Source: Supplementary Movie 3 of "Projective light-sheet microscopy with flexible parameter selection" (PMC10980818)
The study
The authors develop a light-sheet method (oblique plane microscopy, OPM) in which a tilted light sheet sweeps through the sample during one camera exposure, giving a 2D projection. A rolling camera shutter sets how thick a slab of the sample enters the projection.

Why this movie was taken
It varies the shutter width on a living sample. It shows a Drosophila embryo expressing UAS-Actin5C-RFP (actin tagged with red fluorescent protein; the methods describe the mesodermal driver Mef2-Gal4), in greyscale, brighter where there is more signal. There are six panels. Five are labelled with projection depth (PD): 1.1, 4.2 and 8.5 µm (top row), 21.2 and 42.4 µm (bottom left and middle). The bottom right panel, "Global shutter", is a projection without the rolling shutter. Whether the panels were recorded one after another is not stated. Imaging was at 19.8 Hz with 50 ms exposure; printed clocks run from 0 to about 1.9 s and differ slightly between panels. Scale bars 50 µm.

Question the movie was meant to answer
How does the image of the embryo depend on the projection depth, and what can be followed over time in each panel?

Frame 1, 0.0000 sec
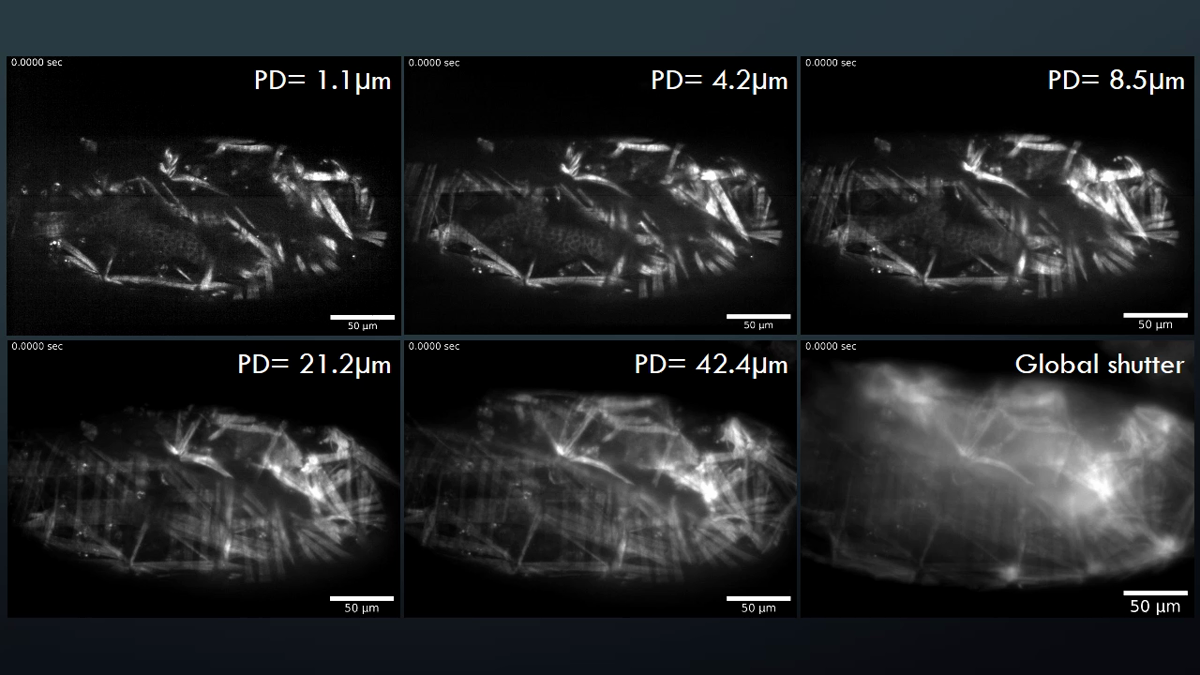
The system is the musculature of a Drosophila embryo. Mef2-Gal4 drives Actin5C-RFP in the mesoderm, so signal reports mainly actin-rich muscle. Each body-wall muscle is known to be a single multinucleate fibre, built by myoblast fusion and anchored at its ends to epidermal tendon cells. Motor neurons trigger calcium release, myosin pulls on the actin filaments, and the shortening fibre deforms the body wall. Embryonic movement is known to begin as brief muscle-driven twitches and to become episodic, nerve-driven bursts and then slow waves along the body (PMC3631234), so a recording of a few seconds could catch a movement or a quiet interval.

The embryo is already well muscled: long, straight straps converge on shared points, probably attachment sites, and a dense, fan-like group crowds one end, probably the head and pharyngeal muscles. This suggests a late stage, after fusion and attachment. The trunk runs to the opposite edge of the field, so the other end of the body is probably out of view. The 1.1 µm slab cuts many fibres into short pieces and exposes a faint cellular mesh inside, perhaps gut wall. Slabs of 21.2 and 42.4 µm join fibres from different depths into whole parallel sets, repeating along the trunk, but hide that mesh. Without the rolling shutter, out-of-focus light veils all but the strongest fibres. One frame cannot show whether any muscle is contracting; the test is which slab lets a fibre be followed if it moves.

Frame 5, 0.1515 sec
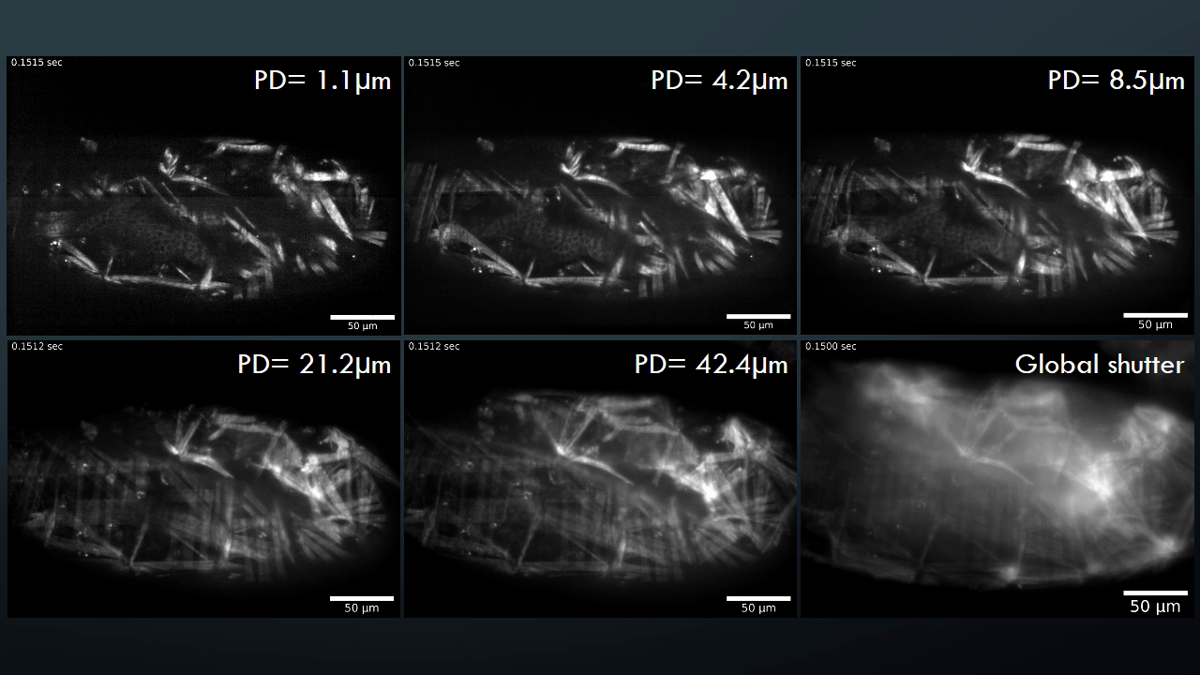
The muscles stay at rest over these 0.15 s. No fibre visibly shortens, thickens or swings about its attachment point, and the straps meeting along the body wall keep their lengths and angles at every projection depth. The thin slabs make this the stronger evidence: a fibre sliding even a few micrometres through the 1.1 µm slab should change which pieces are lit, yet the same pieces persist. The faint inner mesh, perhaps gut wall, also holds its place, so no neighbouring contraction is visibly pushing on it.

Most likely the motor circuit is between bouts of activity, although 0.15 s is also short enough to miss a slow contraction. Actin5C-RFP reports where actin is, not calcium or force, so the fibres could carry steady tension against their tendon cells without showing it. If the panels were recorded one after another, each samples its own brief quiet interval.

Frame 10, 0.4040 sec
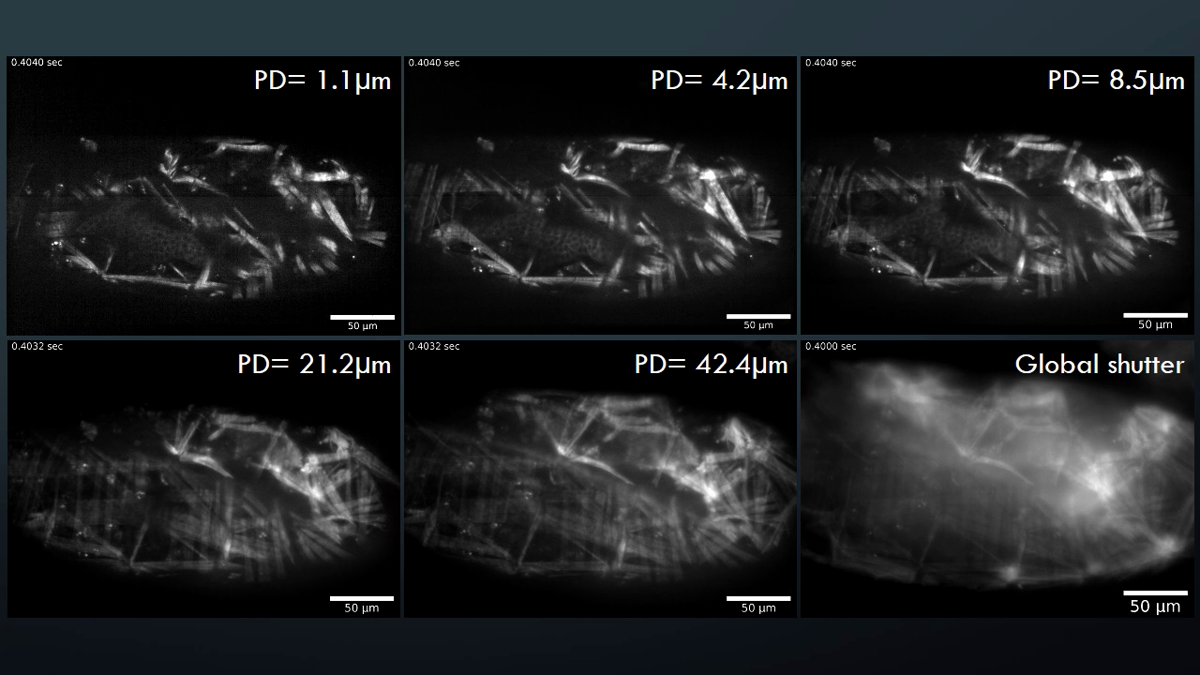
The trunk body wall starts to move, probably as its muscles begin to contract. In the 1.1 µm slab, from about 0.25 s, fibres on the lower mid-trunk wall slide about 3 µm away from the presumed head, while fibres at the rear of the field slide about 2 µm toward it. Neighbouring stretches of wall are therefore converging, and the tip of the presumed head moves less than 1 µm, so this is not drift of the whole embryo.

The 4.2 µm slab shows a similar but smaller convergence. In the 8.5 µm slab only a patch beside the presumed head muscles slides, by about 2 µm, and the strap fan in the 21.2 and 42.4 µm slabs moves 1 µm or less. If the panels were recorded one after another, each would catch a different moment of activity. The faint inner mesh stays in place along the body, so the gut, if that is what it is, is not yet being dragged along. Actin5C-RFP reports the fibres' position and length, not calcium or motor-neuron firing, so the trigger is a guess. The general dimming fits RFP bleaching rather than actin loss.

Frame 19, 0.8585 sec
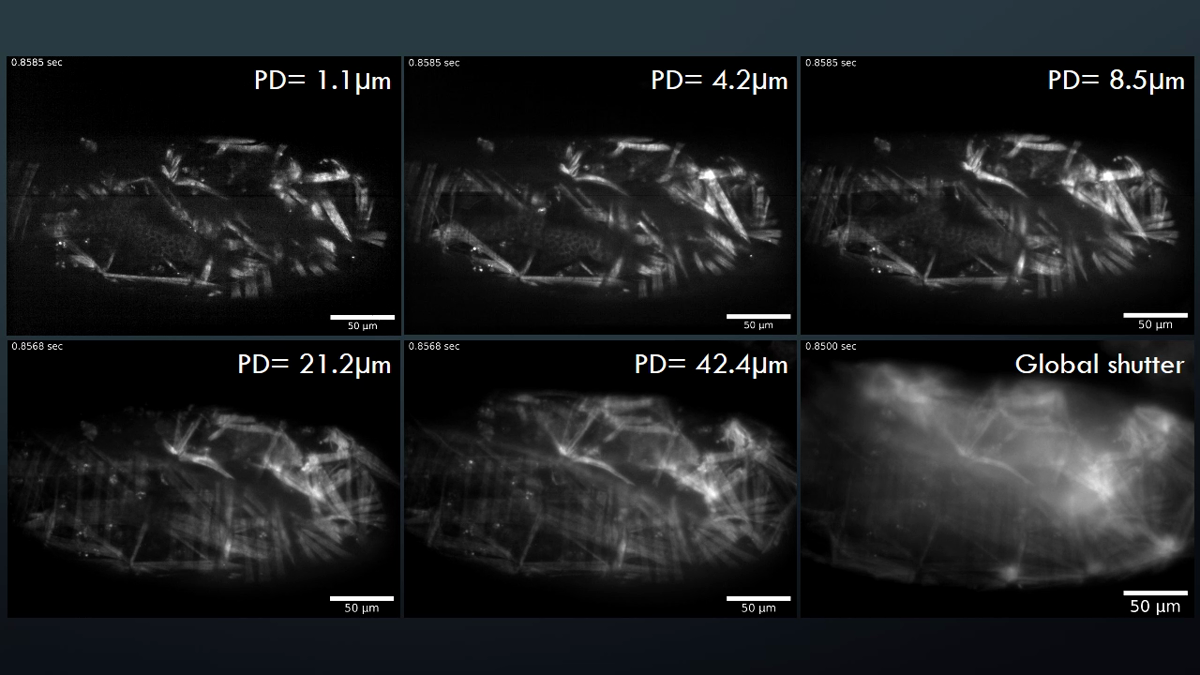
Body-wall muscles in the trunk are contracting. In the 1.1 µm slab, fibres at the rear of the field have now slid about 7 µm toward the presumed head and the upper trunk wall about 4 µm, while the junction where the rear strap meets the long lower strap has barely moved. The stretch of wall behind that junction is therefore shortening, from about 47 to 42 µm. The long lower strap is also shortening, from about 63 to 57 µm, and so is the curved strap running from the fan's shared point, from about 51 to 46 µm. The straps stay straight or keep their bend rather than buckling, as actively shortening fibres should.

The presumed head stays almost fixed and acts as the anchor toward which the trunk is drawn. The inner mesh moves only 1–2 µm, so the wall is sliding past what may be the gut. The 21.2 µm slab shows its fan nearly still and the 42.4 µm slab shows its rear fibres shifted about 3 µm, so the panels do not share one movement. Motor drive is the likely cause, though nothing here reports nerve activity.

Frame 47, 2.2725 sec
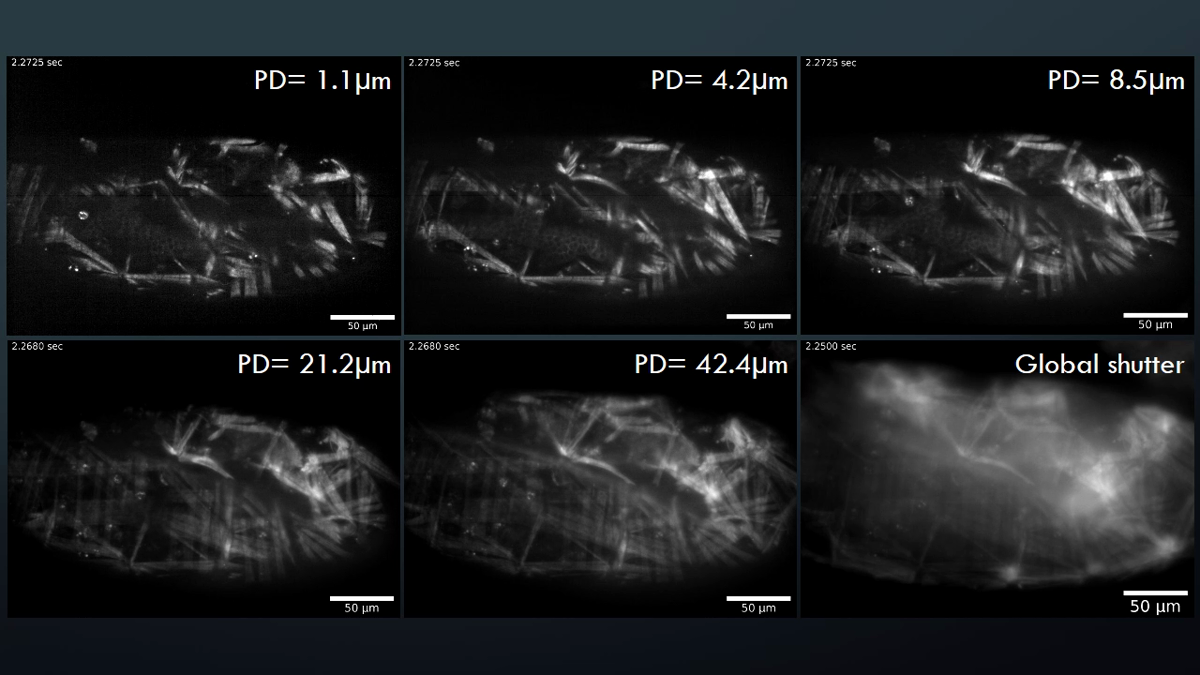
The contraction now pulls the trunk strongly toward the presumed head. In the 1.1 µm slab the junction at the rear end of the long lower strap travels about 15 µm over this interval, fastest at roughly 16 µm per second near 1.3 s. The strap shortens to about 49 µm by 1.5 s, some 20% below its starting length, and then holds. It stays within the 1.1 µm slab along its length, so tilt cannot explain a loss that would need an angle of nearly 40°. Meanwhile the stretch of wall behind the junction lengthens again. Contraction therefore seems to pass from rear to front, as in a forward peristaltic wave.

The fan's shared point is drawn about 4 µm further and its curved strap shortens to about 41 µm. The inner mesh keeps its pattern and hardly travels, so the wall slides over it. A round body near the rear appears as a small spot by about 0.8 s, becomes a ring about 8 µm across by 1.6–1.9 s, and moves headward with the wall, as a hemocyte or vesicle carried by tissue would. Paired bright spots enter mid-trunk at about 1.8 s. A similar body enters the 8.5 µm slab by 1.4 s, where the surrounding rear wall is still.

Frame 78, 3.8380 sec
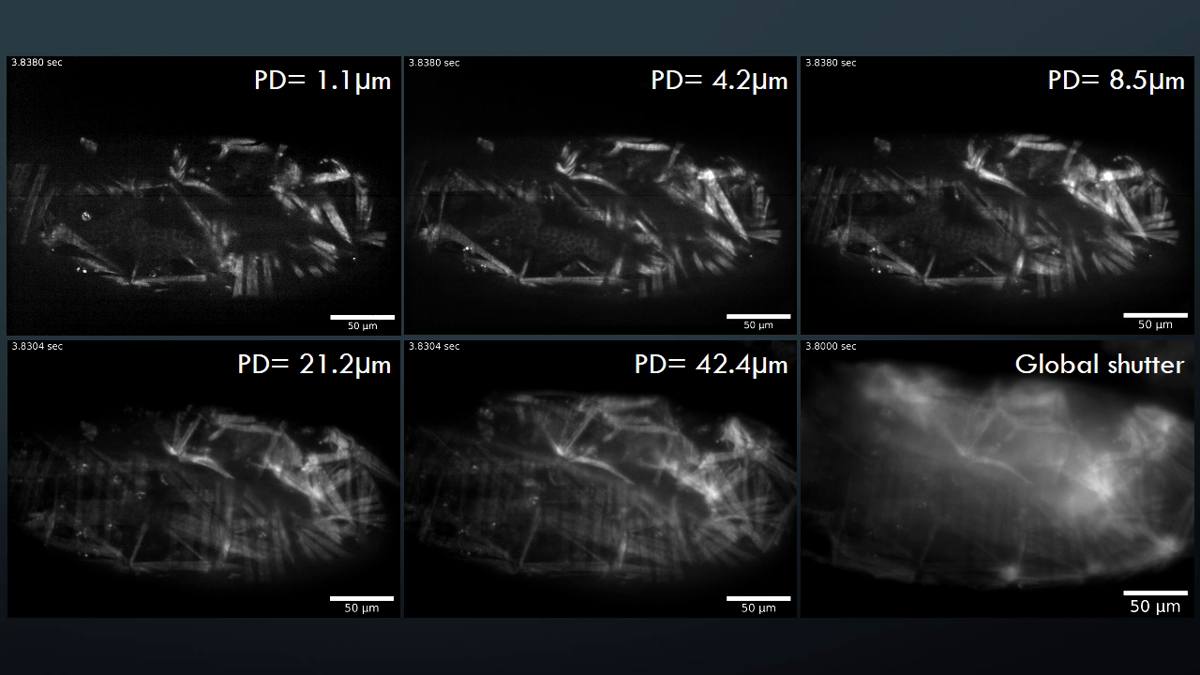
The contraction reaches the next stretch of wall toward the presumed head while the one behind it eases. In the 1.1 µm slab the junction slows and stops near 3.3 s, about 20 µm from where it began. The front end of the long lower strap now moves headward by 9–10 µm, so the wall between it and the parallel fibre row shortens from about 42 to 35 µm, and the strap lengthens from about 49 to 56 µm. The row brightens and lengthens as the wall bunches and carries new fibre stretches into the slab. This rear-to-front order fits a slow forward wave. Waves in newly hatched larvae last about 1.4 s (PMC3616270), and the first complete embryonic waves about 10 s (PMC3631234), so this speed suits an immature motor circuit.

The ring-like body moves only about 2 µm further, and the paired spots leave by about 3.3 s. In the 42.4 µm slab a round body shoots about 16 µm headward between 3.4 and 3.75 s while fibres at the rear slide 3–4 µm the other way, probably carried by displaced fluid or gut. In the 4.2 µm slab the rear wall has slid rearward by up to about 11 µm and begins to return.

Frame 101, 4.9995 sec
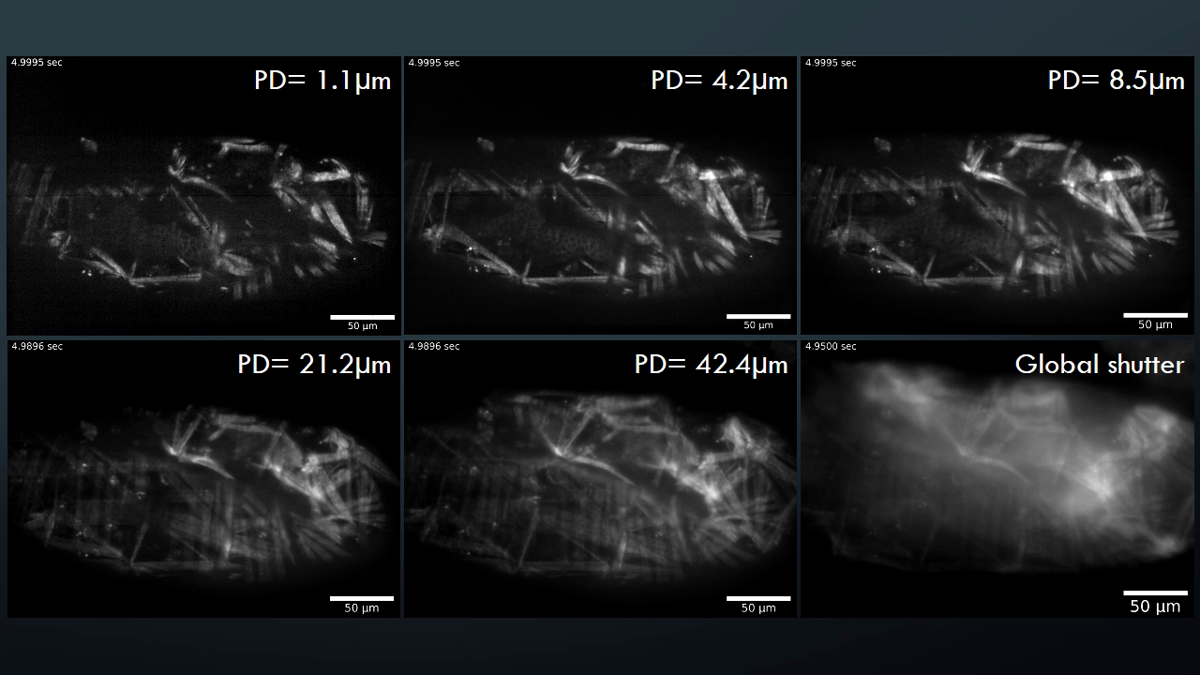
The mid-trunk muscles partly relax while the rear is pulled headward once more. In the 1.1 µm slab the front end of the long lower strap slips back 2–5 µm, and the wall between it and the parallel row lengthens from about 35 to 39 µm. The row breaks up and a cluster of fibre ends replaces it as the wall unbunches through the slab. At the rear, a quick movement between about 4.0 and 4.2 s carries wall fibres and the ring-like body roughly 3.5 µm headward. The rear strap leaves the slab and a knot of fibre ends takes its place, so the wall there also changes depth. A second local contraction outside or below the slab is the likeliest cause.

The ring-like body fades out by about 4.5 s, probably moved out of depth; rupture is possible but less likely. The fan's shared point stays about 7 µm from its start, so the trunk has not fully relaxed. In the 4.2 µm slab the rear wall returns by about half of its rearward excursion. The lower wall disappears from the global-shutter panel only in its final exposure, probably through an incomplete sweep or illumination change.

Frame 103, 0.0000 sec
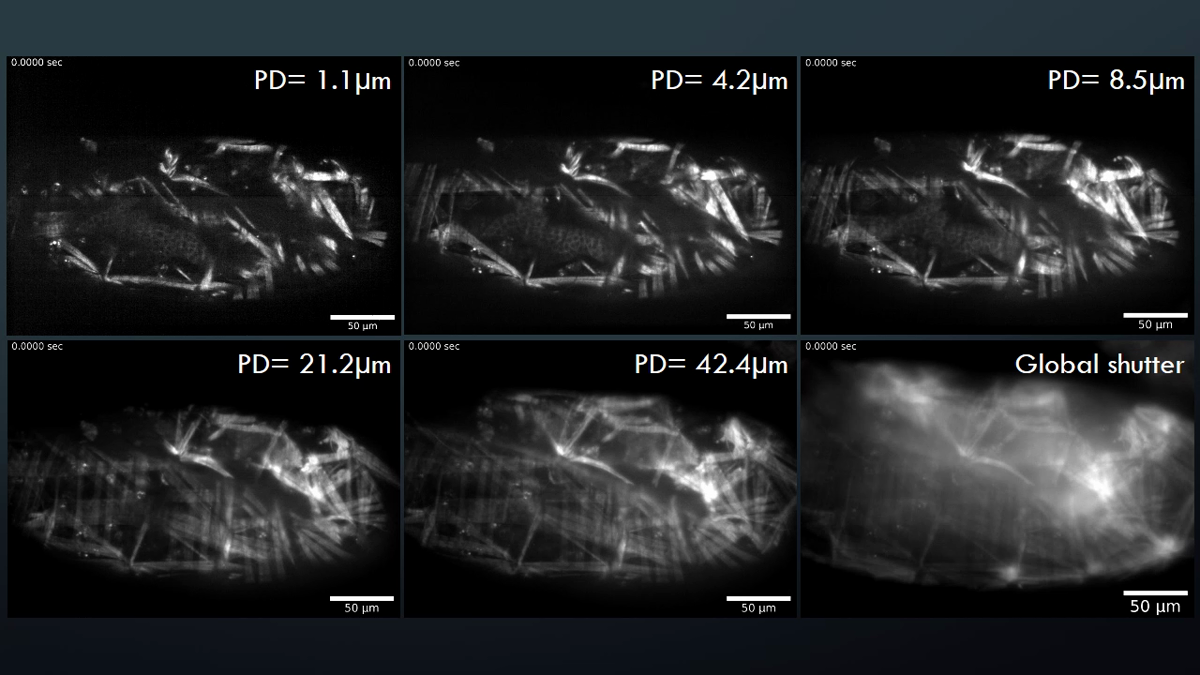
The clock has reset, so this is the first frame replayed, not a sudden relaxation. Start against end gives the net result of the contraction. In the 1.1 µm slab the rear wall ends about 20 µm nearer the presumed head and the fan's shared point about 7 µm nearer, while the tip of the presumed head is within 1 µm of its start. The trunk in view has therefore shortened like a telescope, with the lower wall between the ends of its long strap reduced from about 78 to 66 µm. Changing fibre pieces are the by-product: as wall slides and bunches, the thin slab cuts it along different stretches. The inner mesh is still present at the end, only dimmer and cut a little differently.

At clock zero the junction at the rear end of the lower strap lies nearly 20 µm further back in the 1.1 µm slab than in the 4.2, 8.5 and 21.2 µm slabs, although fibres near the presumed head coincide. One embryo cannot hold both positions at once, so the panels were recorded at different times. Every panel also dims by 20–30% with no general loss of fibres, which fits RFP bleaching better than actin loss.

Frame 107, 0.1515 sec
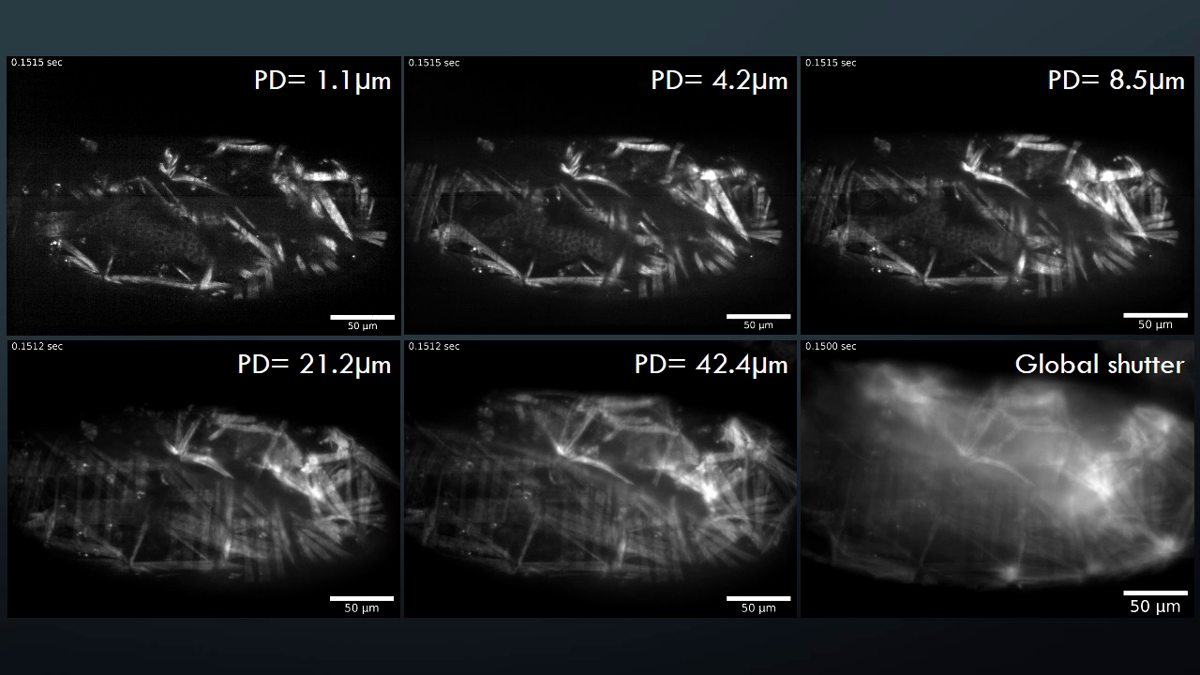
The muscles are still quiet in this replay of the first 0.15 s, which makes it a useful baseline for the contraction that follows. In the 1.1 µm slab, wall fibres, inner mesh and strap fan move by less than about half a micrometre. The visible movement starts only at about 0.25–0.4 s, so the contraction develops from apparent rest during the recording rather than being a recoil from one already under way.

Apparent rest does not mean zero force: fibres holding steady tension against their tendon cells would look the same, since Actin5C-RFP reports length and position only. A replay adds no independent evidence about how often this embryo rests.

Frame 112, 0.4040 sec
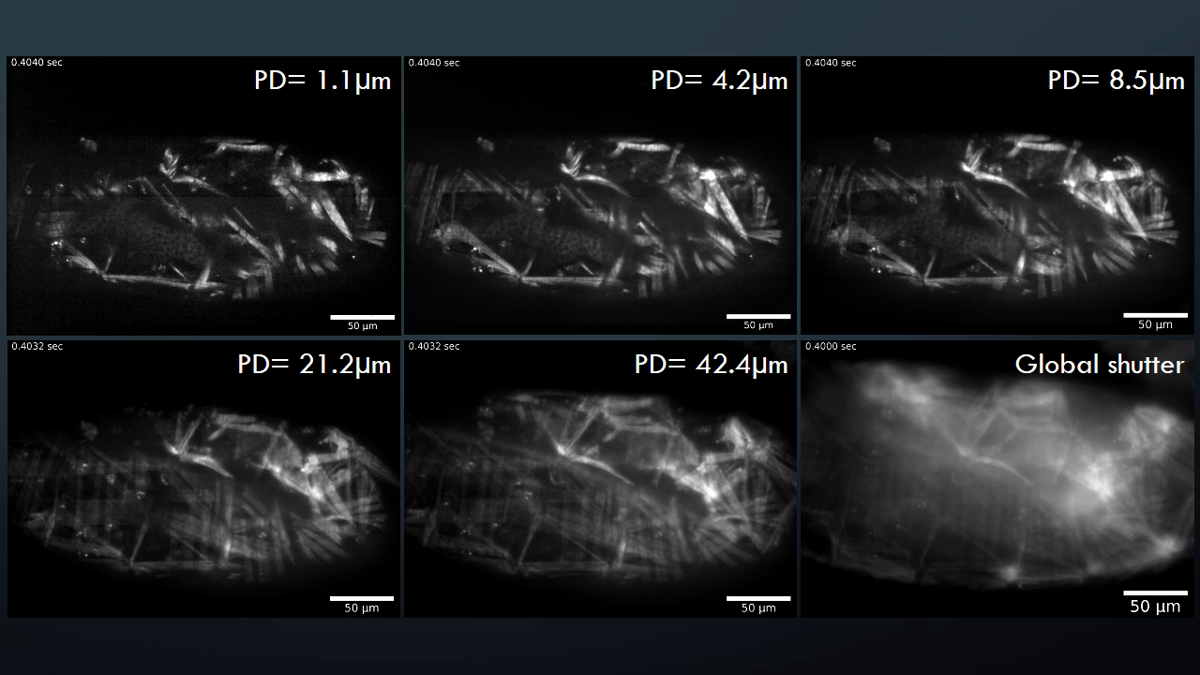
Contraction of the trunk wall is just beginning in this replay. In the 1.1 µm slab the lower mid-trunk wall has moved about 3 µm rearward and fibres at the rear about 2 µm headward, opposed movements that whole-embryo drift or flicker could not give. The strap fan is nearly still in the 42.4 µm slab, and the 4.2 µm slab shows a weaker convergence along the lower wall.

The inner mesh does not follow the wall, which helps to place it inside. Mef2-Gal4 is known to be active in body-wall, visceral and heart muscle (PMC11730430), so if the mesh surrounds the gut, its RFP probably comes mainly from the thin visceral muscle. Its round dark gaps could be spaces between fibres or nuclei that exclude actin, though weak driver activity in another tissue or autofluorescence from yolk or gut remains possible. A mesh that stays put while the wall starts to move is loosely coupled to it, as a gut suspended in hemolymph would be.

